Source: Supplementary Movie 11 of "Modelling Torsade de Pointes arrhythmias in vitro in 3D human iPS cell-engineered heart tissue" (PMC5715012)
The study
The authors grow self-beating cardiac tissue sheets from human iPS cells, mostly mixtures of cardiomyocytes and mesenchymal (non-muscle) cells about 5-6 cell layers thick. They lay them on multi-electrode probes and test how drugs that block the IKr potassium channel, mainly E-4031, affect their electrical activity and beating.

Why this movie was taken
It is an example of their live motion imaging (Motion Vector Prediction), which computes tissue movement from video by block matching. No fluorescent marker is described for this method. A colour map over the camera view shows local deformation speed, always as a positive value, so contraction and relaxation each give a signal. No colour key is printed; purple is presumably low and red high, through cyan, green and yellow. There is one panel. Drug, dose, cell mixture and cell line (by default 836B3) are not stated for this movie; E-4031 treatment is likely. Scale bar 1 mm. No clock is printed; the frame interval is not given (18-150 images per second across the study), and many frames are repeats.

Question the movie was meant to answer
Where in the sheet is motion detected at each moment, and how does its pattern change over time?

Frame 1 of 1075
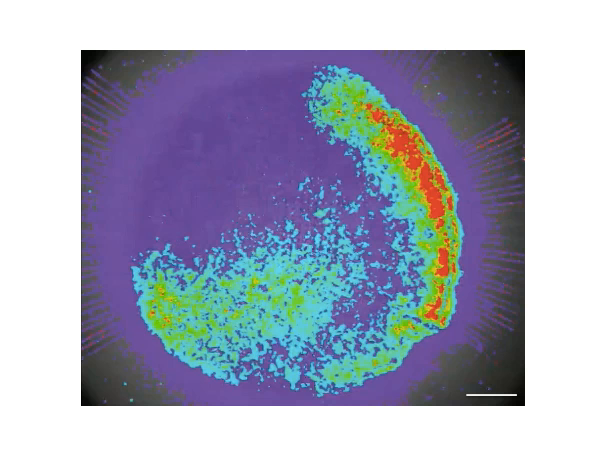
This is a disc of engineered human heart tissue whose moving area is about 7 mm across, a few cell layers thick, in which iPS-derived cardiomyocytes are probably interwoven with non-muscle mesenchymal cells. In such tissue, pacemaker-like cardiomyocytes fire spontaneously and the action potential passes between neighbours through gap junctions. Calcium entry then triggers sarcomere shortening, and repolarization, partly through IKr, lets the cells recover and relax. Blocking IKr, probably with E-4031 here, delays that recovery, and where the delay is uneven an impulse can be blocked, turn and re-enter tissue that has recovered. The map tests whether the sheet still beats as a unit, reporting how fast the tissue deforms but not whether it is shortening or lengthening.

At this instant the sheet is not moving uniformly. Tissue along one long arc of the margin deforms fastest, a neighbouring sector reaching into the interior moves more slowly and patchily, and the remaining sector is almost still. Different regions are therefore at different phases of the beat. That would fit an activation wave partway across the sheet, possibly a circulating one, with one region contracting while another relaxes. Uneven tissue thickness or anchorage could also produce local differences, and a single frame gives no direction of travel, so re-entry remains only a possibility.

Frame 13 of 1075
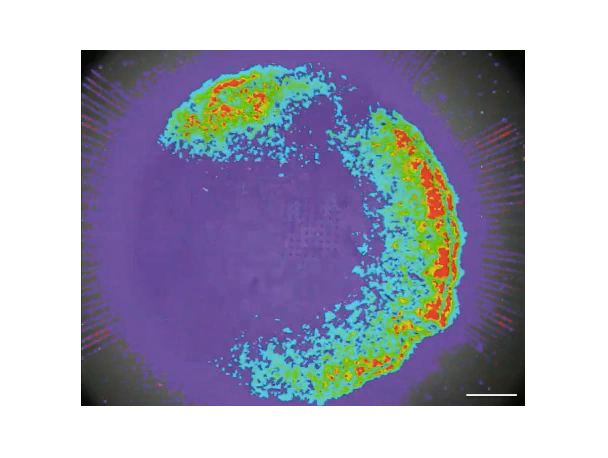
Mechanical activity is travelling around the disc, so neighbouring sectors take their turns in sequence rather than beating together. The fast-moving marginal arc has advanced counterclockwise into a previously still sector, while tissue behind it quieted. The broader, slower band has followed the same way, leaving its original sector nearly still and sweeping onto the margin the first arc vacated. That margin therefore moved, slowed and moved again, with a quiet gap now separating the two bands.

The likeliest reading is an action potential passing cell to cell through gap junctions, with the leading band marking contraction and the following one relaxation as calcium falls. The map cannot distinguish this from two successive contraction waves. Uneven thickness or anchorage cannot alone explain the shifting pattern, though it may explain why the same stretch of margin is again fastest. Directional travel strengthens the case for re-entry, but no full circuit has been completed yet.

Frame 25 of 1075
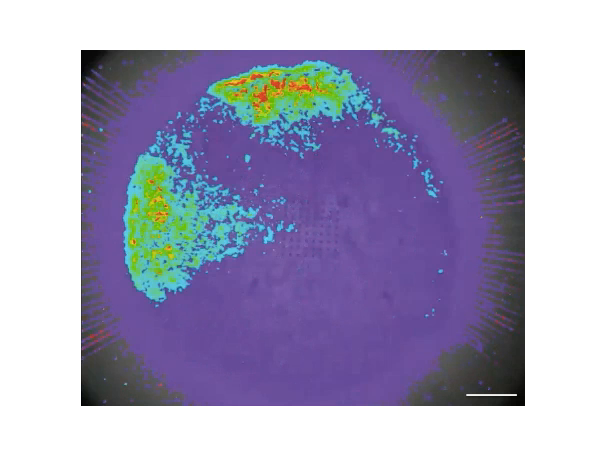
Both bands of motion keep travelling counterclockwise, so cells around the sheet are still taking turns rather than beating together. The leading band has moved down onto the flank that was still earlier, and a weaker, patchy spoke now reaches from it toward the electrode grid near the centre. That is the shape expected of a wave pivoting around a central region. The quiet centre may be its core, or simply tissue pulled evenly from all sides.

The trailing band has moved onto the margin the leader vacated, repeating the same path, as either relaxation after contraction or a second wave would. It has also shortened: its tail cleared much of the opposite margin while its front advanced less, leaving over half the disc nearly still. Cells there finished moving within a short time of one another, so contraction timing or conduction probably varies regionally. Re-entry gains support, but neither band has closed a circuit.

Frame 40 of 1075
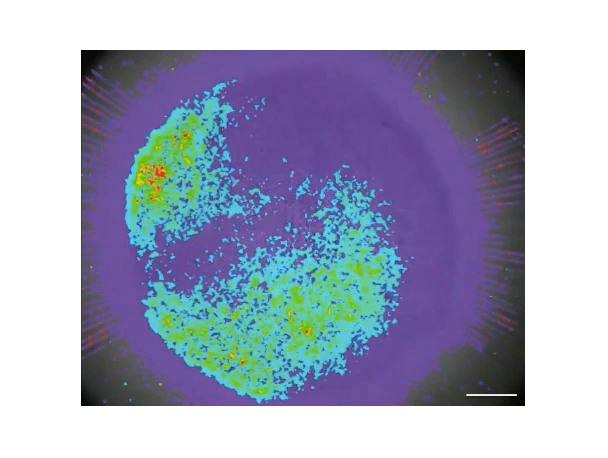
The leading band has fanned out from the margin into the interior, so a much larger share of the sheet is now deforming together. It continued counterclockwise along the margin while its inner part crossed the electrode grid and began curling up its far side, ahead of the marginal part. A curved front with its inner end leading is what a wave turning about an off-centre pivot would give, because inner cells have a shorter path. A front simply spreading into excitable tissue could look similar. My earlier suggestion that the grid region is the quiet core now looks less likely, since motion passed through it.

The leader's peak speeds have fallen as it broadened, perhaps because interior cells pull against neighbours on all sides. The trailing band remains compact and fast, running along the flank the leader left, still separated by a quiet gap. It may be relaxation or a second contraction. The far flank is still quiet, so no circuit has closed.

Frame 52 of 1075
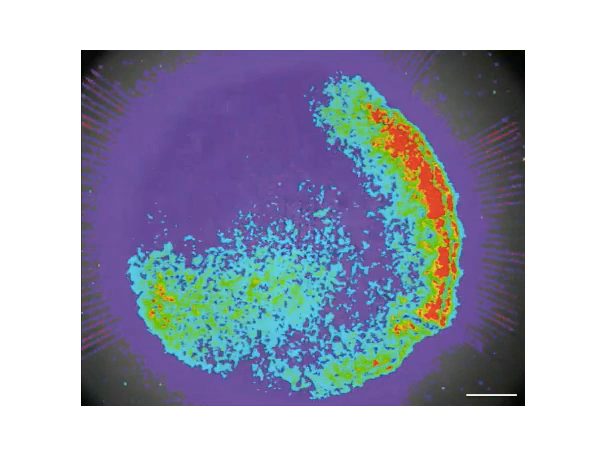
The leading band has crossed the disc and returned to the far flank, the same marginal arc it occupied in the first frame, so the impulse has essentially completed its first circuit. Cells that moved at the start are moving again, and the trailing band is back in the lower sector too, so the whole map closely resembles the opening one. That return strengthens the case for re-entry, in which a front reaches tissue that has become excitable again.

The leader's interior part led, fanning outward until it reached the margin along a broad front, and only then did speeds jump to the highest of this interval. Many marginal cells probably move almost together there, with no muscle outside to pull back. This fits the idea that interior cells are held in check by neighbours on all sides, though thickness or anchorage could contribute. The trailing band has spread inward to the electrode grid, which moved, quieted and is moving again. This repeat of the leader's path and fanned shape suits relaxation following contraction, but also a second wave. The quiet gap between them has narrowed and partly filled.

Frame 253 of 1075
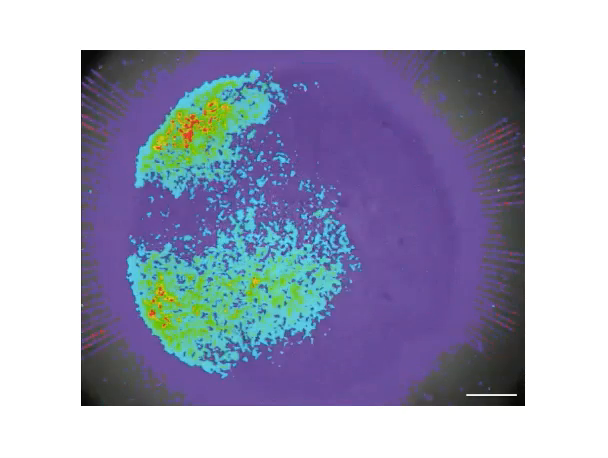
The sheet has kept circling for almost four more turns since the first closed, each taking about 54 frames. The leading band travels up the far flank, over the upper margin and back into the fan, crossing the electrode grid. The pattern recurs nearly unchanged, with motion always present somewhere and no pause for the whole sheet. That is strong mechanical evidence for sustained re-entry, in which the front keeps finding cells that have repolarized and become excitable again. A pacemaker focus should instead spread outward and let the sheet rest.

The two bands stay unevenly spaced: at each place the second arrives about one-third of a rotation after the first, then two-thirds pass before the next front. This fits contraction and relaxation from one circulating impulse better than two independent waves, though motion speed cannot prove it. Both bands speed up on the same far flank, so local thickness, anchorage or the free edge probably sets that peak. The upper interior stays quiet and may hold the pivot, but low strain there would look the same.

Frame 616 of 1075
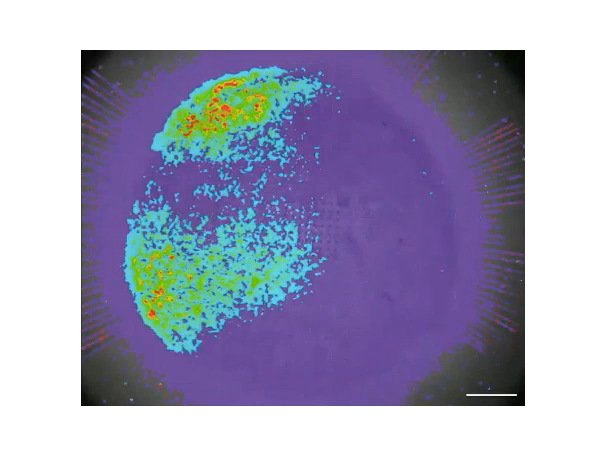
The sheet is still in the same rotation, though only about one more turn of tissue motion has been shown, because playback stood still for much of this interval while the authors' overlay was displayed. On either side of the pause the front runs counterclockwise over the upper margin and fans into the interior, and the second band follows it along the margin. Both still peak on the far flank. The pause is editorial; the tissue did not stop beating.

The overlay marks the leading band as wavefront and the trailing one as wavetail, turning around a core in the upper interior. This matches contraction followed by relaxation from one impulse, though it is the authors' interpretation of the same motion. The tissue between front and tail, which each place occupies for about one-third of the cycle, would be held contracted; the rest would be relaxed and probably regaining excitability. Electrical recovery itself is not measured here. No hole is visible at the core, so uneven conduction or refractoriness may hold it there, perhaps through local cell mixture or IKr block.

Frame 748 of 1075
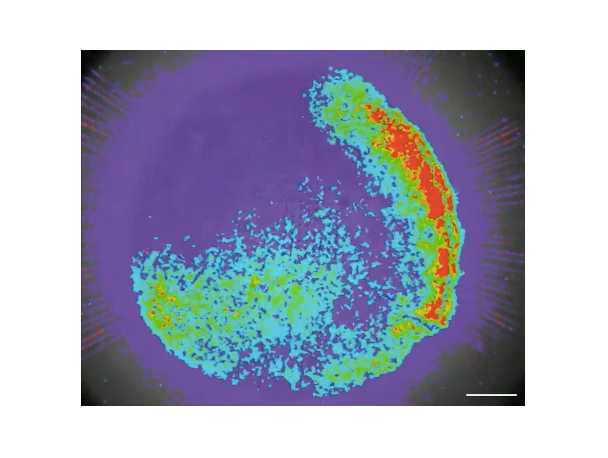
The sheet is still in the same re-entrant rotation after about two and a half more circuits. The front turns counterclockwise about the upper interior, fans through the electrode grid and again peaks on the far flank, while the wavetail fans through the lower sector behind it. The wave has neither drifted, broken up nor stopped, and each turn still takes about 54 frames, as at the start. This suggests that cells ahead of it keep regaining excitability in time.

Each region is swept by front and then tail, with the tail arriving after the same one-third of the cycle around the whole margin. That third is probably the time cells stay shortened. The fixed one-third to two-thirds timing favours contraction and relaxation from one impulse, since two waves following each other would tend to space out evenly. The far flank relaxes about as fast as it contracts, so tissue mechanics probably set its peak.

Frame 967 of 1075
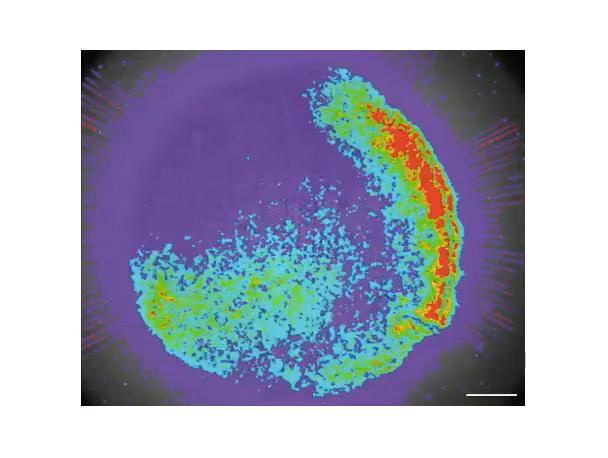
The sheet is still in the same re-entrant rhythm. After four further circuits, the front again passes along the far flank while the wavetail fans into the lower sector. Its direction, upper-interior pivot and roughly one-third lag from front to tail are unchanged. The area deforming fastest has not shrunk, so there is no sign of weakening contraction, and front cells evidently keep recovering before the impulse returns. Even much of the fine patchiness recurs, which suggests that fixed tissue structure, perhaps the local muscle and mesenchymal mixture or anchorage, shapes the motion.

The front enters the lower interior as a fan with a fairly crisp curved edge, but the motion there ends in scattered patches, and the tail begins just as patchily. If the front is contraction, neighbouring cells probably start shortening in tight sequence, while the end of shortening and the start of relaxation vary more from place to place, as repolarization and calcium removal would. Pull from the contracting flank could also scatter that motion, so this does not demonstrate uneven IKr block.

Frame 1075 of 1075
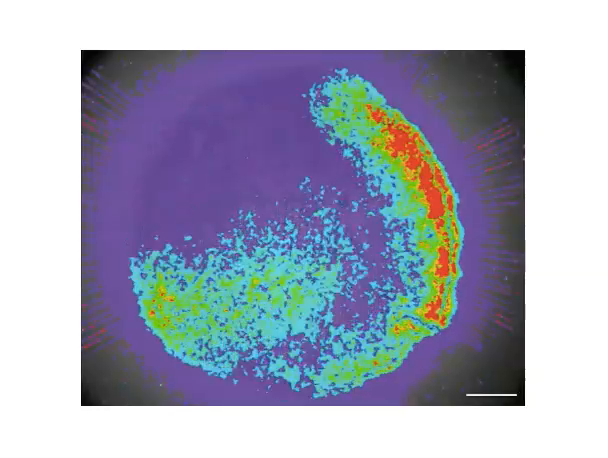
The sheet ends the movie still in one-way rotation. Over two cycles, the front crosses the far flank and upper margin, turns down into the lower interior as a fan, and returns to the far flank with no whole-sheet rest. The wavetail retraces this path about one-third of a cycle later. That remains what a re-entrant impulse would produce, with cells regaining excitability and relaxing before the front returns.

The map repeats closely from turn to turn while the fine noise outside the tissue differs, so these are probably separate beats rather than replayed footage. About 14 turns have now been shown, with the same period and a pivot that moved by no more than about half a millimetre. The wave therefore behaves as if anchored. Elsewhere, stable spirals in heart-cell monolayers tend to pin to small local irregularities [PMC10604593], but none is identified here. Front and tail both show the same fast strip and notch on the far flank, so local thickness, attachment or edge shape probably governs deformation there. Neither the electrical recovery nor any role of IKr block can be read from motion alone.

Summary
In this sheet, about 7 mm across, cardiomyocytes probably pass action potentials through gap junctions; calcium entry then shortens sarcomeres, and repolarization and calcium removal let them relax. Because the map shows only speed, contraction and relaxation each appear as a band of motion. A leading band ran counterclockwise along the margin, fanned through the interior and electrode grid, and by about frame 54 was back on the flank where it began. A second band repeated its path about one-third of a cycle later. The circuit then kept repeating, with motion always present somewhere in the sheet.

The authors' overlay, displayed while playback is paused (roughly frames 272 to 584), labels the bands wavefront and wavetail around a core. This fits one re-entrant impulse whose front keeps meeting recovered cells. About five turns precede the pause and nine follow it, all at about 54 frames per turn. They differ in fine noise, so they are not replayed footage, and the rotation was stable over about 14 turns. Real times are unknown.

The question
The movie clearly shows where motion is detected. Two bands occupy different sectors while the rest is nearly still: along one flank and the lower interior in frame 1, at the upper margin and opposite flank in frame 25, and in adjoining upper and lower sectors in frame 253. The pattern rotates counterclockwise, fanning out in the lower interior and narrowing along the margin, with little motion near the upper interior.

It also shows how the pattern changes: it rotates, and otherwise holds its period, direction, speed and pivot. The authors' untreated sheet (Supplementary Movie 3) behaves differently, with bands sweeping the view one way and then stillness until the next beat. Neither onset nor termination appears here. Re-entry is strongly supported; electrical recovery and drug effect are not shown.

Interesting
First, front and tail share local fast spots almost exactly, including the far-flank strip, and the tail is nearly as fast as the front. Fixed thickness, attachment or cell mixture may set local deformation. I am confident of the pattern, less of the cause. Pace the same sheet from different sites, then map thickness and stain for muscle and mesenchymal cells.

Second, the tail follows after the same one-third of a cycle around the whole margin. Cells may stay shortened that long, leaving two-thirds for relaxation and recovered excitability. In Supplementary Movie 3 each beat likewise sends two successive bands along the same path before the view rests, which supports one impulse giving both. I am fairly confident; simultaneous voltage, calcium and motion imaging would test it and could reveal an excitable gap.

Third, the wave turns around the quiet upper interior without a visible hole, and its pivot stays within about half a millimetre, unlike the meandering sheet in Supplementary Movie 8. Anchoring is well supported, but the core could be a small irregularity of the kind that pins spirals in other heart-cell monolayers [PMC10604593], functional block, or poorly coupled tissue. Low strain could also explain its quietness. My confidence in its nature is low. Optical mapping with and without E-4031, followed by connexin staining, would distinguish these.

